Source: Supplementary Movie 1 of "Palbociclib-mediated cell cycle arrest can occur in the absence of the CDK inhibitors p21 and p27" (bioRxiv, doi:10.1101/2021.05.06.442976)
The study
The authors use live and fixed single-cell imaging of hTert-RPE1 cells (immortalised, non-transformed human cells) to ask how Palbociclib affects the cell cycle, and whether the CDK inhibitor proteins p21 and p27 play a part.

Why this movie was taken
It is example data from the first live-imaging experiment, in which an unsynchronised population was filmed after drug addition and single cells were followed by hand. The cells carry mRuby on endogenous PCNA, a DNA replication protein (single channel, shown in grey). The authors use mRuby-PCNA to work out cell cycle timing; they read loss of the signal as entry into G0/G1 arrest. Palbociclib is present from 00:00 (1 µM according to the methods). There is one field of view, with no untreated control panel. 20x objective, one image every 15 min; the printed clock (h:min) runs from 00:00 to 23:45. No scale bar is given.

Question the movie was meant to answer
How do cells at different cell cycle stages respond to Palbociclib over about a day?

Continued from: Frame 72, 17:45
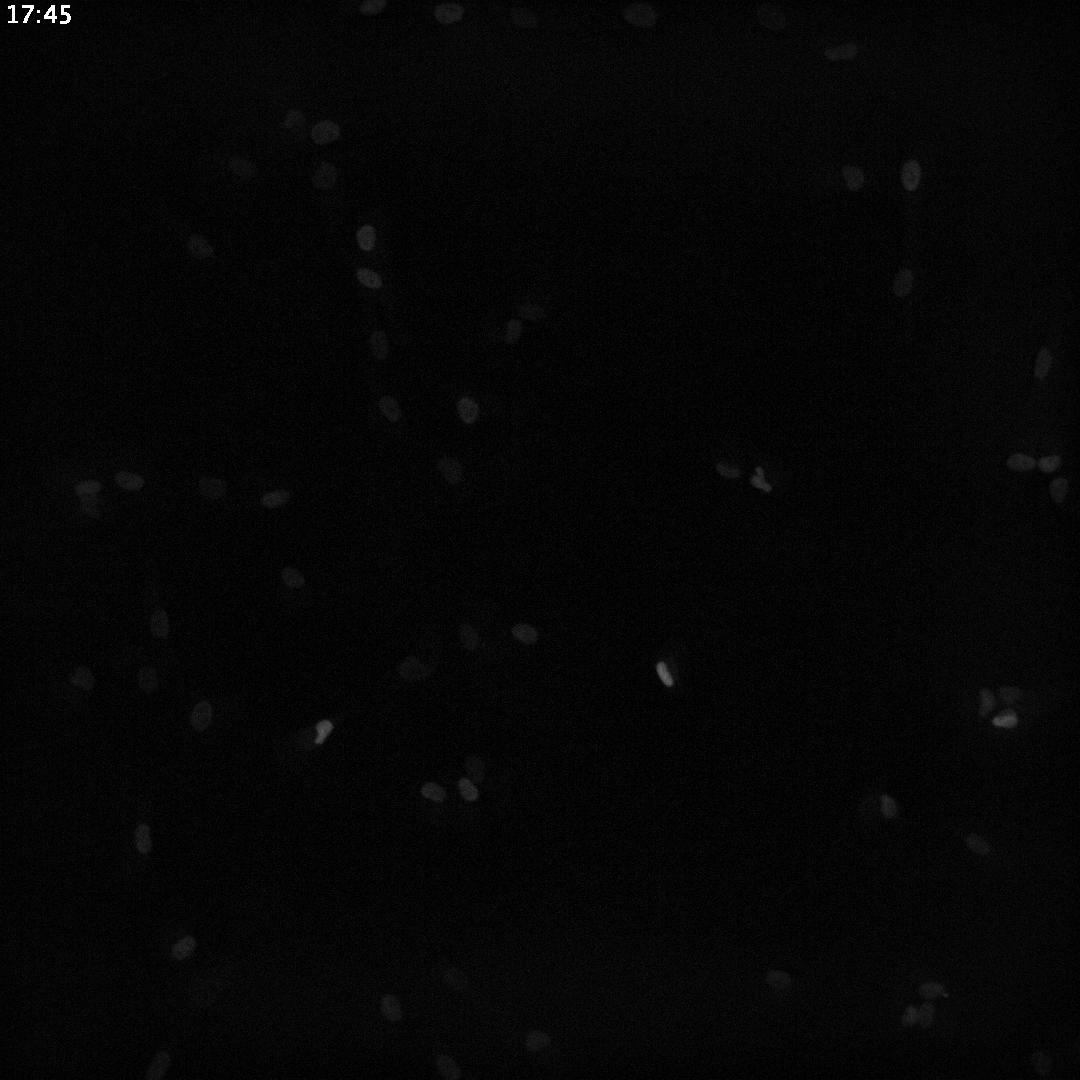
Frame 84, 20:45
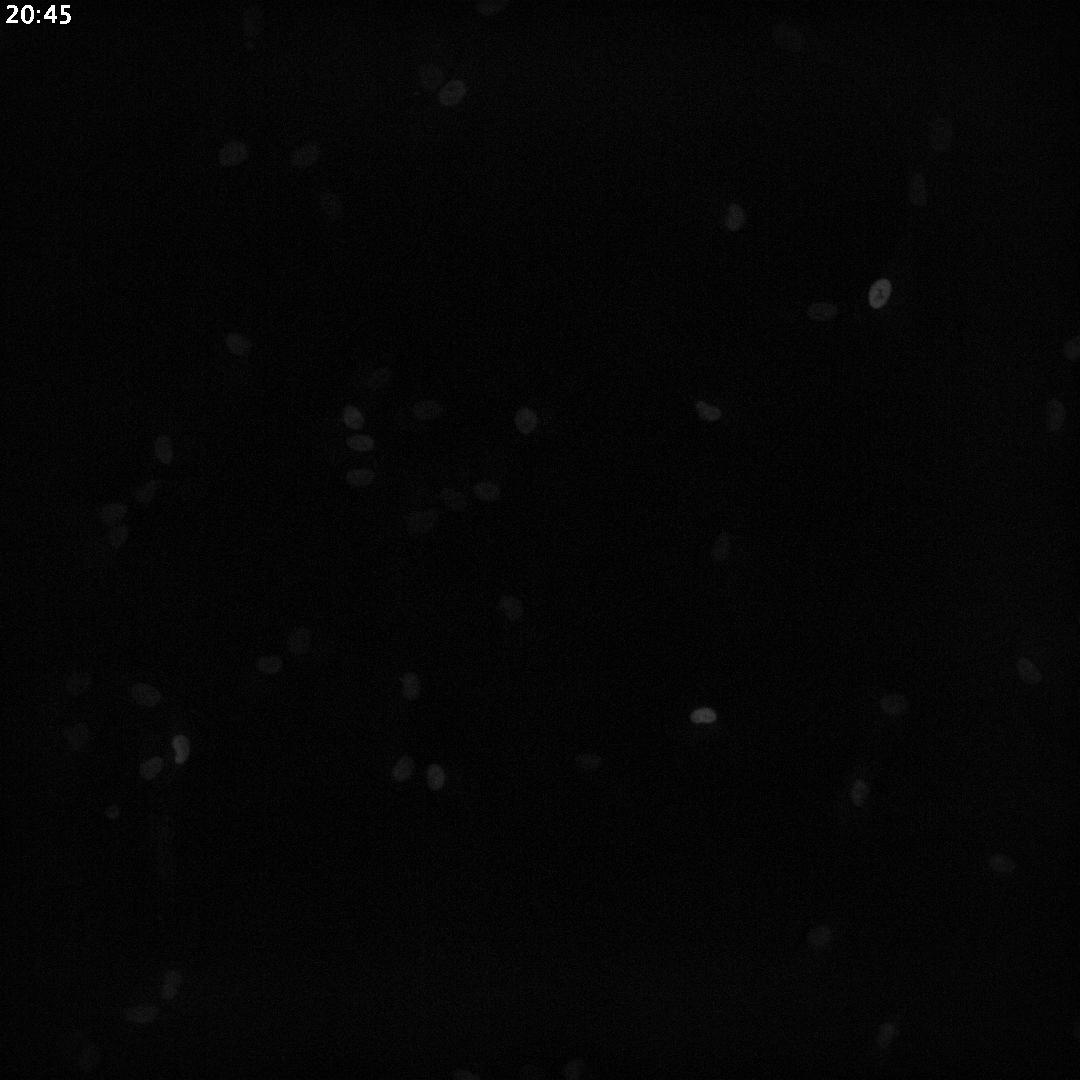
Most of the arrested cells keep losing PCNA, while the exceptional cell at upper right pulls further away from them. It stays traceable as it migrates downward past a dim neighbour, and its total PCNA nearly doubles again in these three hours, to about four to five times its low point. Because the oval nucleus keeps its size, the rise is real PCNA accumulation, as if E2F activity has returned. Dark patches, probably nucleoli, now stand out against smooth PCNA. With this reporter, such a rise accompanies S-phase entry (PMC5464964), so it has probably reached the G1/S boundary or early S, though without clear foci replication is not shown. It may be escaping through CDK2: in other non-transformed human cells, some enter S phase under 1–3 µM Palbociclib with little sign of residual CDK4/6 activity (PMC7576148).

No cell visibly divides or shows clear replication foci, so the block otherwise holds. In the central group, several spread nuclei are now barely above background, fitting gradual PCNA turnover. The lower-left crescent dims as it relaxes, while the lower-central one stays compact and bright. The bright nucleus at the right edge migrated out rather than fading.

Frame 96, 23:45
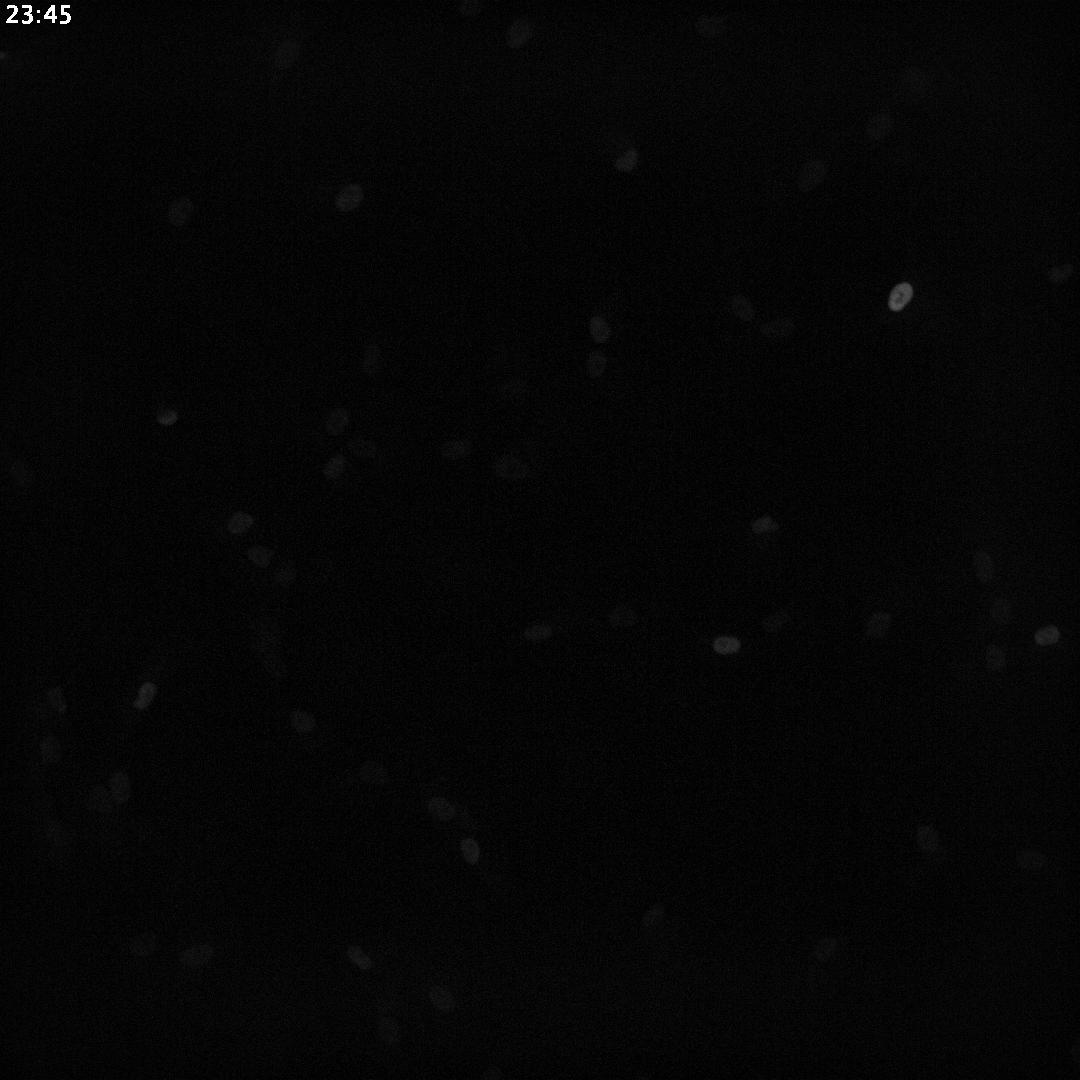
After nearly a day in Palbociclib, almost every cell here is held before S phase and is losing PCNA, as expected if active Rb keeps E2F targets off. No cell divides over these three hours, no nucleus shows clear replication foci, and typical nuclei hold about a quarter of a newborn daughter's PCNA. The decline is graded and incomplete, so these cells are probably drifting from G1 into G0-like arrest at different rates. They still migrate, and none visibly dies.

The upper-right cell remains the exception. Its total PCNA climbs by a further 40%, to about seven times its low point and close to the level of the cells that replicated earlier. It is probably in S phase, where early foci can be too fine to resolve at 20x. Yet it shows no coarse late foci some eight hours into the rise, whereas an earlier cell showed them after about six, so S may be slow, and replication is still not shown.

The lower-central nucleus contracts sharply around 22:45, then relaxes intact and dimmer by 23:45. Its total PCNA did not rise as it contracted, so much of its brightness came from compaction. The brighter nucleus near the right edge migrated in.

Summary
RPE1 cells need CDK4/6 to inactivate Rb and release E2F in G1, but S phase, G2 and mitosis run largely on CDK2 and CDK1. Palbociclib reached a mixed population at 00:00, and the cells' fates followed that logic. A cell already in mitosis divided by 00:15. Replicating cells moved from many PCNA foci to a few large late ones, then to even PCNA as clamps left finished DNA; the last clear foci disappeared by 11:00. A few cells that probably entered S around the time of drug addition also went through it. G2 cells broke down their nuclear envelopes, rounded and usually had two daughters within 30–60 minutes. The last visible division was complete by 14:15.

No daughter visibly started replicating. Their PCNA fell steadily from soon after division, with a half-life of roughly six to eight hours. It had about halved in the oldest by 09:45, and by 23:45 typical nuclei held about a quarter of a newborn's PCNA, as expected if active Rb stops PCNA being replaced, probably as cells drift from G1 towards G0. The cells kept migrating, with no visible death. One upper-right cell instead gained PCNA about sevenfold from about 15:00–16:00.

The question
Cells in S, G2 or mitosis that stayed in the field completed their cycle and divided (02:30, 06:15, 10:45 and through 14:15). So did at least one that was probably in late G1 or at the start of S. Their daughters, and the other cells that began in early G1, stopped before S and slowly lost PCNA (05:30–23:45). One nucleus was almost PCNA-negative at 00:00, too early for the drug to be responsible.

The movie answers partly. Fates by stage are clear, but without an untreated control it cannot show drug dependence or delays. PCNA also slips in even G2 nuclei, so the loss reports lack of replacement plus some bleaching, not exit alone. Cells cross the field edge, early-S foci may be missed at 20x, and G1 and G0 are not sharply distinguished. It says nothing about p21 or p27.

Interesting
First, the upper-right cell entered from the top edge almost PCNA-negative and then accumulated PCNA without compacting, while nearly all others faded. It may be escaping through CDK2, a delayed route seen in other non-transformed human cells under Palbociclib (PMC7576148). I am confident of the rise, moderately of S entry, unsure of the route. Longer imaging with a CDK2 activity sensor, then staining for phospho-Rb and EdU, would test this.

Second, two cells finished S only at about 09:30 and 11:00. Their total PCNA doubled, one from about 02:00 and one from the first hour, and a third cell rose similarly before migrating out. With this reporter a PCNA rise marks S entry (PMC5464964), so some probably entered S after drug addition, already committed in late G1; a very early S phase at 00:00 is the alternative. Confidence is moderate. A CDK2 sensor before drug addition, against untreated cells, would decide.

Third, several G1-like nuclei become bright crescents, then relax intact. In one followed closely, total PCNA barely changed, so the brightening is compaction. Cytoskeletal forces or a crowded perinuclear compartment during migration may dent them. I am confident that it is reversible, not of its cause. Imaging actin, microtubules and Golgi, with myosin inhibition, would test this.

